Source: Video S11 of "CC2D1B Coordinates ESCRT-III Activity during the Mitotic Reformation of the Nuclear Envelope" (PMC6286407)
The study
The authors deplete CC2D1B, a protein that binds ESCRT-III membrane-remodelling proteins, from cultured human cells and use live imaging to ask what it does when the nuclear envelope reforms after mitosis.

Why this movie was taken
Elsewhere in the study, cleavage furrow ingression is used as time zero, and this movie checks whether that is a suitable time marker. HCT116 cells stably co-express GFP-NLS (green, GFP carrying a nuclear localization signal) and H2B-mCherry (red, chromatin); overlap looks yellow to orange. Cells were transfected with control siRNA (label siCtrl) or CC2D1B siRNA (label siCC2D1B). The two conditions are shown one after the other, not side by side: siCtrl first, then siCC2D1B from 5 s of playback. Wide-field microscopy, 40x oil objective, one image per minute. No clock or scale bar is visible in the first and last frames; how movie frames map onto acquired images is not stated.

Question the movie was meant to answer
Does depleting CC2D1B change the timing of chromosome separation relative to cleavage of the cell?

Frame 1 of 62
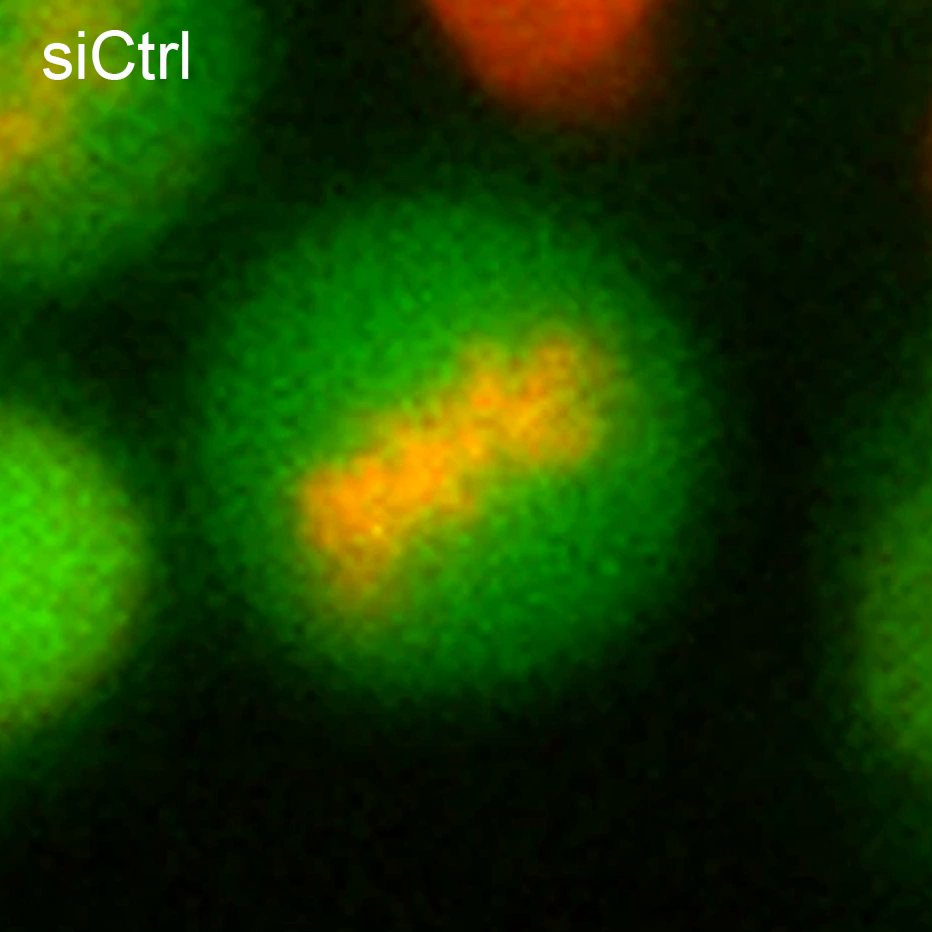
The control cell is in mitosis with its nuclear envelope open: GFP-NLS, which importins would normally concentrate in a sealed nucleus, is spread through the whole rounded cell, while H2B-mCherry marks condensed chromosomes gathered into a bar across the middle. An interphase neighbour shows the contrast, with GFP-NLS concentrated in what appears to be a smooth, intact nucleus. The bar is most likely a metaphase plate seen edge-on. Its ragged, broadened ends could mean that a few chromosomes are still aligning or that the plate is tilted, blurred further by wide-field light. I see neither separated sister chromatids nor a furrow.

In human cells generally, once all kinetochores are attached, the APC/C triggers destruction of securin and cyclin B. Separase then cuts cohesin, the spindle pulls sisters apart, and falling Cdk1 activity lets RhoA drive an actomyosin ring at the equator between them. Membranes then enclose each chromatin mass, ESCRT-III helps seal the remaining holes, and nuclear import resumes.

CC2D1B binds ESCRT-III, so the study times envelope reformation from furrow ingression. That clock is fair only if depletion leaves the interval between chromosome separation and furrowing unchanged. This cell should supply the control interval, with GFP-NLS outlining the cytoplasm so that the furrow can be seen.

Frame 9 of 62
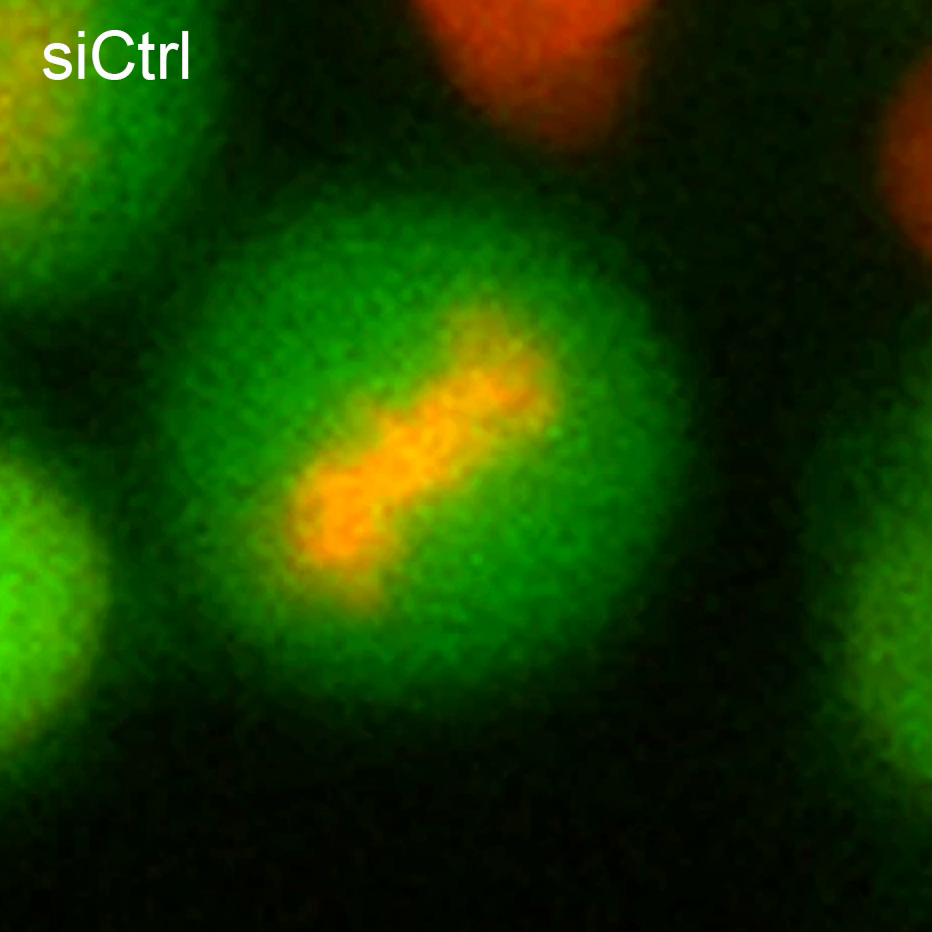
The control cell is still in metaphase: its chromosomes have not split and its outline stays round, with no furrow. The plate keeps nearly the same length, within about 3%, but it turns slightly and H2B-mCherry is gathered into a denser, more even bar. This fits the last chromosomes being drawn to the equator by their kinetochore microtubules and by chromokinesins pushing on their arms, though a slight turn of the spindle or a focus change would also sharpen the plate in projection. The ends still flare, so I can't say that alignment is complete.

GFP-NLS remains spread through the cell, so no sealed, importing compartment has formed around the chromatin. In human cells generally, even one unattached kinetochore keeps the APC/C inhibited through the spindle checkpoint. This cell is probably either still satisfying that checkpoint or has just done so and is degrading securin and cyclin B, which these markers cannot distinguish. Neither of the two events being compared, separation and furrowing, has begun.

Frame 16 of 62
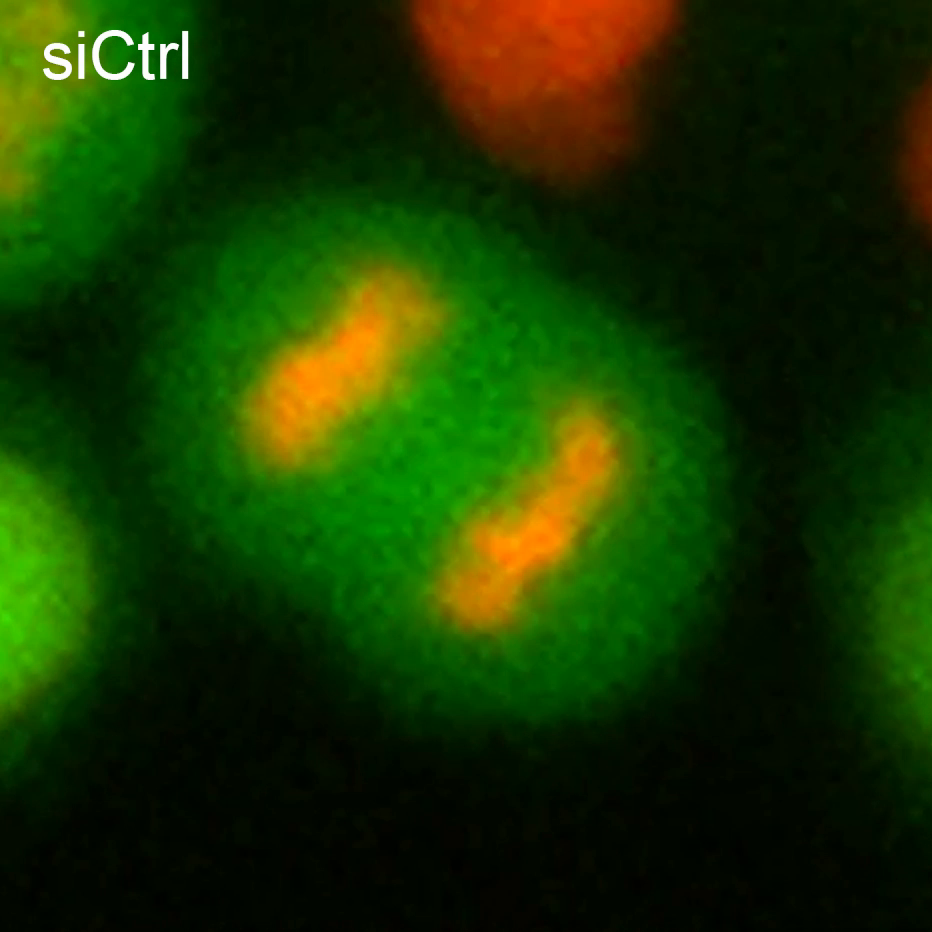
The control cell has entered anaphase and is starting to furrow. The H2B-mCherry bar first thickened along the axis on which the sisters later part, then within a frame became a dim, hollow-centred disc with a ridge toward each pole. Its total chromatin signal barely changed, so the disc is most likely two sister sets already parting, their rims still overlapping in a slightly oblique view. One frame later two masses are distinct, and they then move steadily apart. Clean separation implies that separase has cut cohesin, and so that the checkpoint was satisfied.

The cell lengthens along the same axis, which fits spindle elongation adding to the pull toward the poles. Its flanks flatten, and now one side dents inward between the masses, where midzone signals probably activate RhoA. The first clear dent comes two movie frames after the masses become distinct and about four after the plate began to thicken, a provisional control interval good to about one frame.

GFP-NLS still fills the cytoplasm and isn't concentrated on either mass, so neither has become an importing nucleus.

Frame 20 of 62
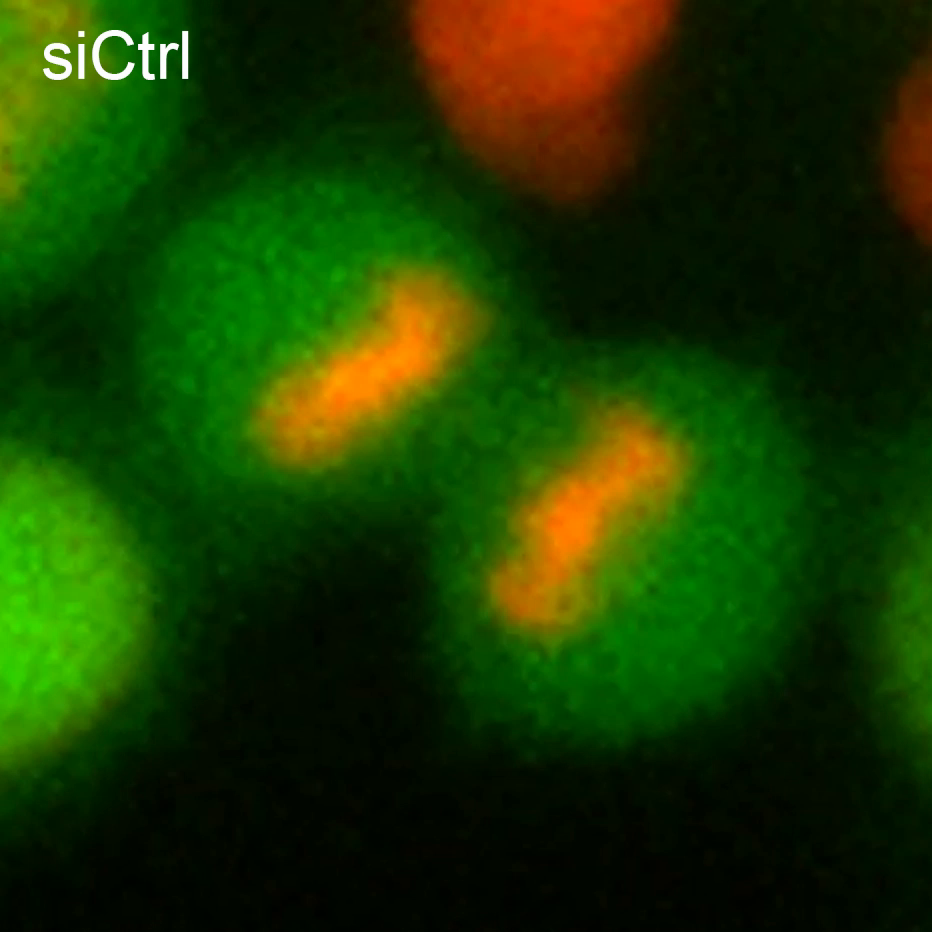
The control cell is now cleaving while chromosome separation nears its end. The chromatin masses moved slightly farther apart at first, then held almost constant spacing at about half the diameter of the metaphase cell, so anaphase movement is largely complete. Meanwhile the furrow deepened quickly: the flank that dented first led, the opposite flank followed, and two rounded daughters now share only a narrow waist. Such lopsided ingression is common in cultured cells and probably reflects uneven contractility or adhesion around the actomyosin ring; in HeLa cells, adhesion to the substrate steers it [PMC4949487].

Constriction appears to move cytoplasm out of the equator. GFP-NLS has dimmed between the masses as the waist thins, and more of each daughter's cytoplasm now lies poleward of its chromatin. Polar relaxation or expansion could contribute.

GFP-NLS still isn't concentrated on either mass, so no importing nucleus is evident, although membranes could already be attaching unseen. This frame confirms the earlier dent as true furrow onset, supporting the provisional interval of two frames from distinct masses to furrow.

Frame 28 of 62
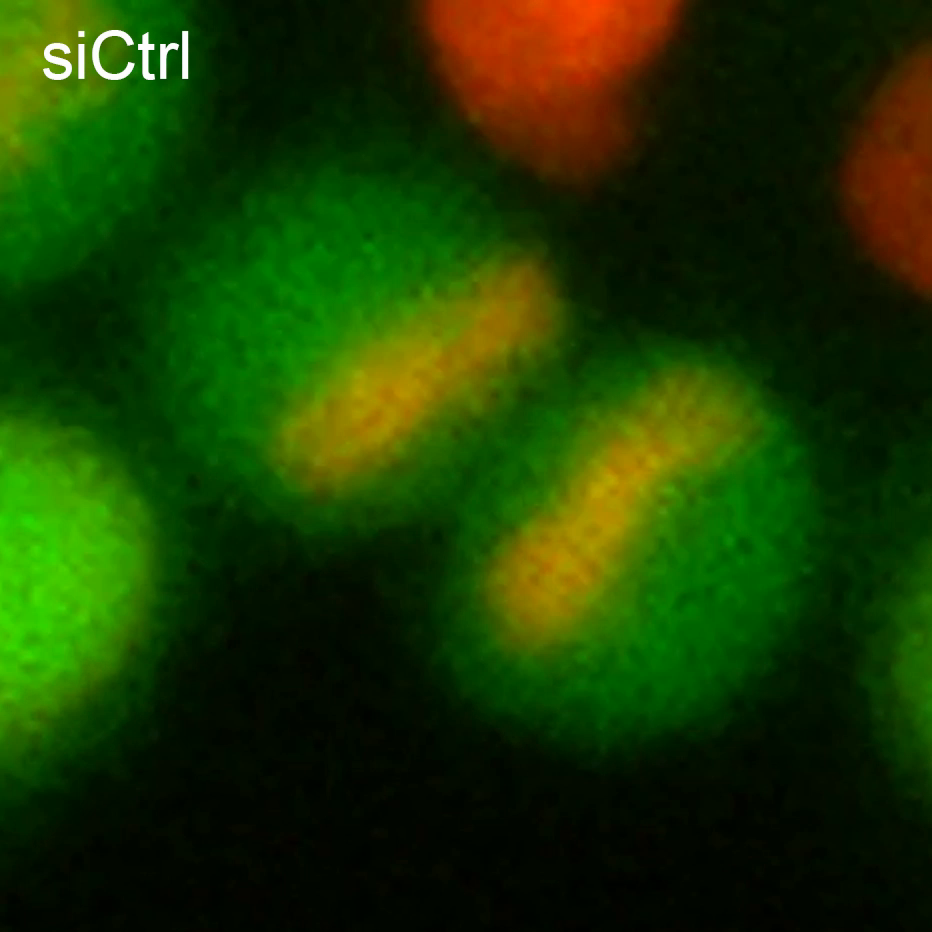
The control daughters have finished furrow ingression, as far as can be resolved, and are moving from anaphase into telophase. The shared waist closed to a thin dim seam within about two frames, six after the first dent, although a fine intercellular bridge could remain, so I can't call abscission. The chromatin masses no longer separate and end about 12% closer together, probably as the daughters settle against each other once the spindle stops pushing; one daughter briefly extends a pointed protrusion, perhaps starting to re-spread.

Each mass then lengthens, and its H2B-mCherry signal becomes smoother and dimmer, most clearly late in the interval. Neighbouring nuclei keep their brightness, so bleaching is unlikely. Early decompaction as Cdk1 and Aurora B activity falls is a good candidate, though tilt or focus could contribute.

In one daughter GFP-NLS itself rises over the chromatin from soon after the waist closes, reaching roughly 20% above cytoplasm at similar depth in the cell, in a band that follows the chromatin. The other shows little change beyond mCherry dimming. Import is therefore probably beginning in at least one forming nucleus. The cytoplasm remains bright, so any sealing is incomplete or very recent, and these markers can't show ESCRT-III directly.

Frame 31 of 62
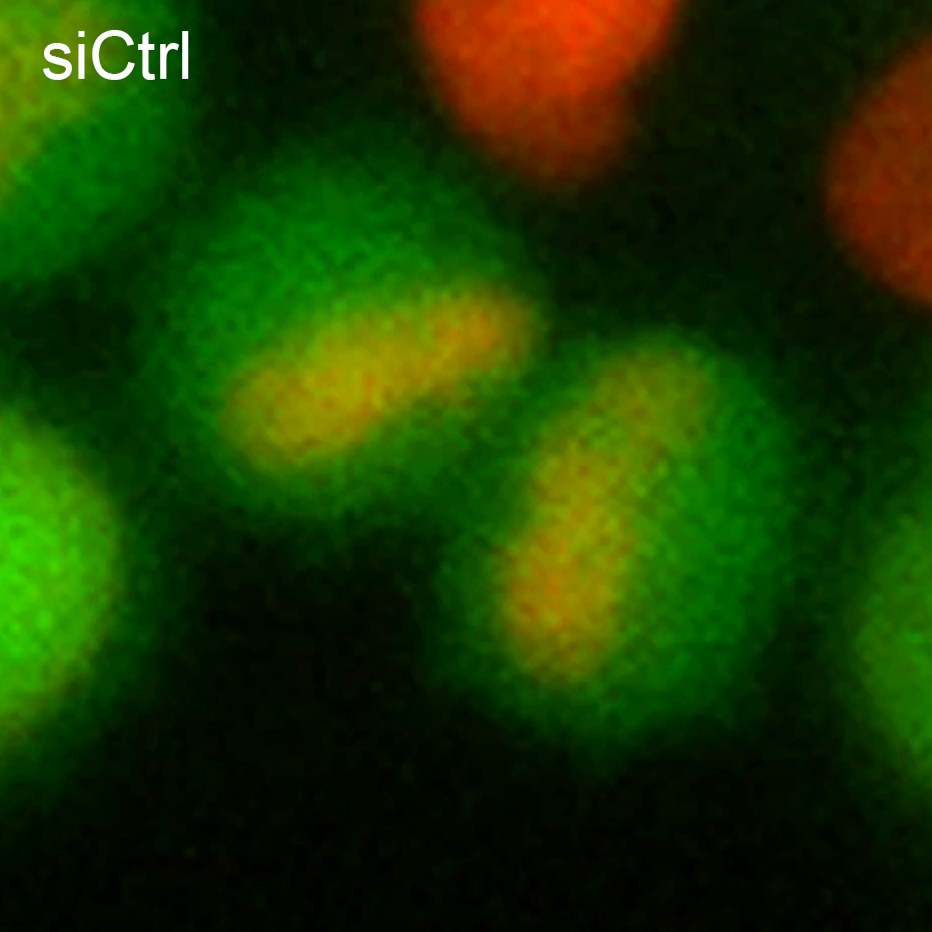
The control daughters are moving further into telophase, swinging their chromatin masses like a hinge while they reassemble nuclei. The masses rotate steadily in opposite directions: their ends on one side spread apart while the opposite ends stay close. With anaphase movement over, this probably reflects the daughters re-spreading and pivoting about a residual bridge or contact, perhaps pulled by remaining spindle or astral microtubules, rather than renewed segregation.

Both masses also broaden and keep smooth outlines, and H2B-mCherry dims slightly more. This supports the earlier suggestion of decompaction, although rotation could contribute to the width.

GFP-NLS is now modestly stronger over the chromatin than in the surrounding cytoplasm, most clearly in one daughter, consistent with early import into partly sealed envelopes. The cytoplasmic pool is still large compared with the neighbouring interphase cell, so nuclear accumulation is far from complete. None of this alters the provisional two-frame interval from separation to furrow onset, against which the depleted cell can be compared.

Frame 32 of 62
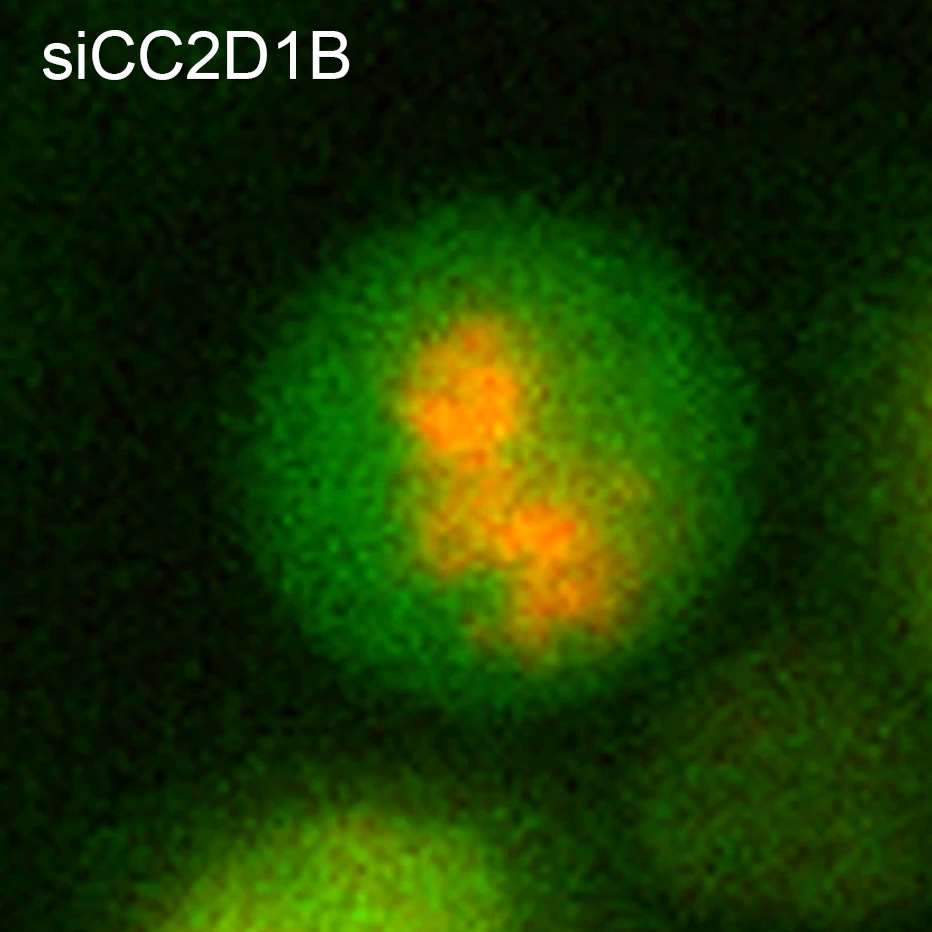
The movie now switches to a different cell, treated with CC2D1B siRNA, so the change from dividing daughters to one round cell is not a continuation. This cell is in mitosis with its nuclear envelope open: GFP-NLS fills the rounded cytoplasm rather than a nucleus, whereas the neighbour below concentrates it in what is probably an interphase nucleus.

Its chromosomes are condensed but poorly ordered. H2B-mCherry forms two dense clumps joined by dimmer chromatin, with ragged lobes to the side. I read this as prometaphase, with kinetochores probably still capturing microtubules and bringing chromosomes to the equator, or as a tilted, incomplete plate. Separated sisters are less likely because the clumps are unequal and connected, and the cell is neither elongated nor furrowed.

The disorder can't be blamed on depletion: the control's plate also began ragged, and one cell at one moment shows no delay. The useful comparison starts when these chromosomes split, against the control's provisional two-frame lead over furrowing.

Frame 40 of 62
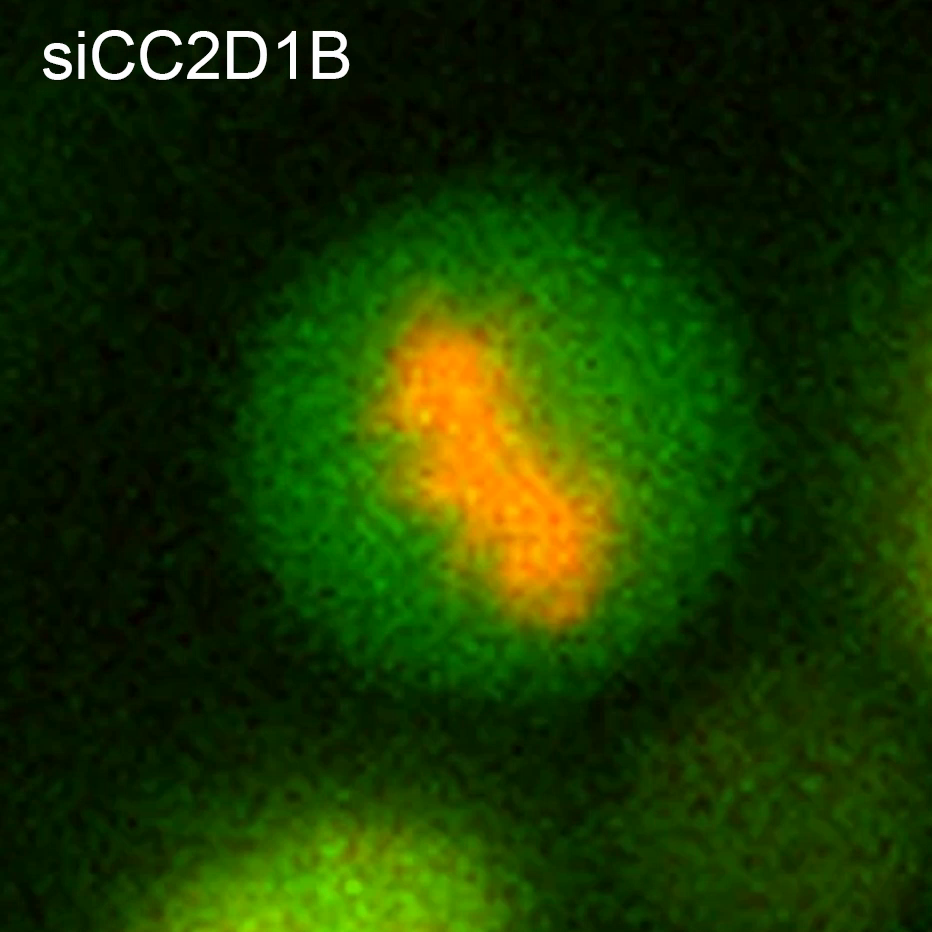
The CC2D1B-depleted cell is gathering its chromosomes into a metaphase plate. The dim stretch between the two H2B-mCherry clumps fills in first. The side lobes then shrink more gradually, and a small spur on one flank, perhaps a chromosome arm or late-aligning chromosome, is drawn in last. The result is one dense, oblique bar. Merging into one mass supports the earlier prometaphase reading over separated sisters. Kinetochore microtubules and chromokinesins are probably centring the stragglers, although a spindle turning edge-on would also make the plate look tighter and brighter.

The cell stays round without a furrow, and GFP-NLS remains throughout the cytoplasm, so no importing nucleus has formed. This cell can therefore assemble a plate after CC2D1B siRNA, although residual protein can't be judged here. How long it takes to align says little, because neither cell's mitotic entry was shown. The interval of interest, from separation to furrowing, has not started.

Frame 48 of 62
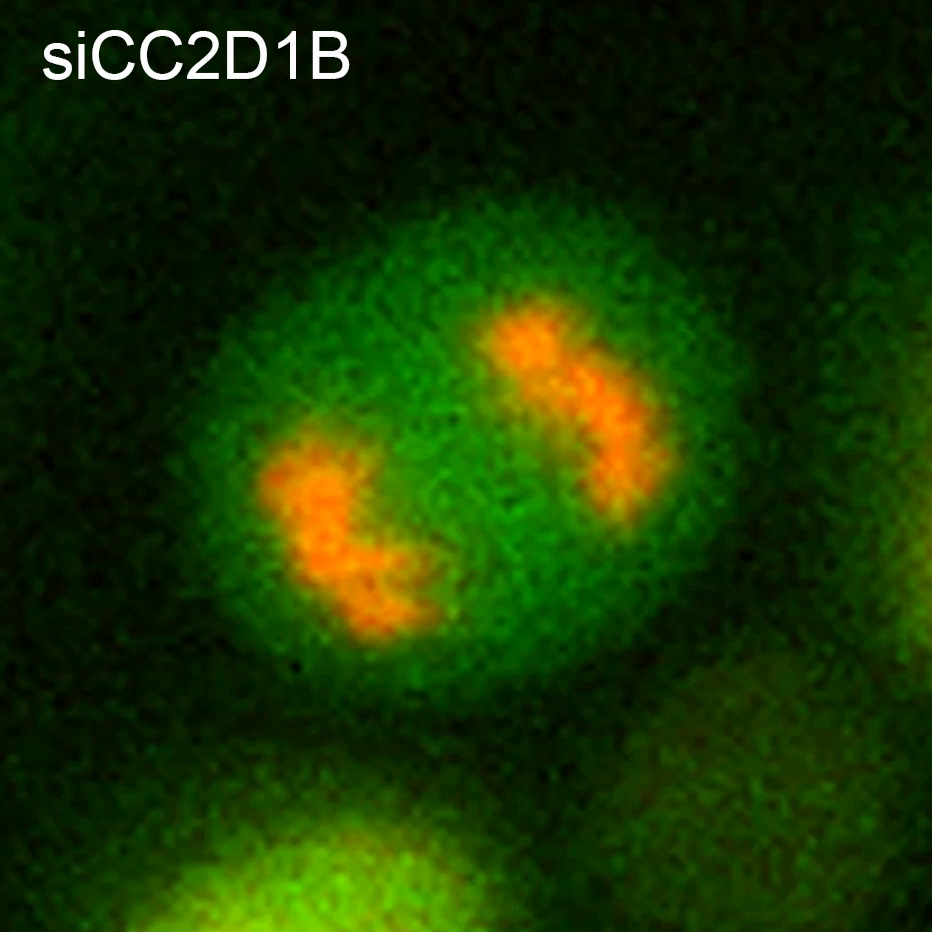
The CC2D1B-depleted cell has entered anaphase. Its plate first tightened slightly, then broadened within about two frames into a dim, mottled disc that became hollow, and resolved one frame ago into two distinct chromatin masses that are still moving apart. The widening followed the axis along which the masses later separated, so the disc probably includes sister sets already parting but overlapping in an oblique view, as in the control.

Separase has evidently cut enough cohesin to split the sisters. Both masses curve around the midzone, as if outer chromosomes trail, and a lobe on one mass reaches inward without bridging to the other. The cell is elongating along the separation axis, probably through spindle elongation, and its equatorial flanks are flattening, but I see no definite dent.

Clear separation again precedes furrowing, matching the control's order so far. GFP-NLS remains cytoplasmic, with no importing nucleus.

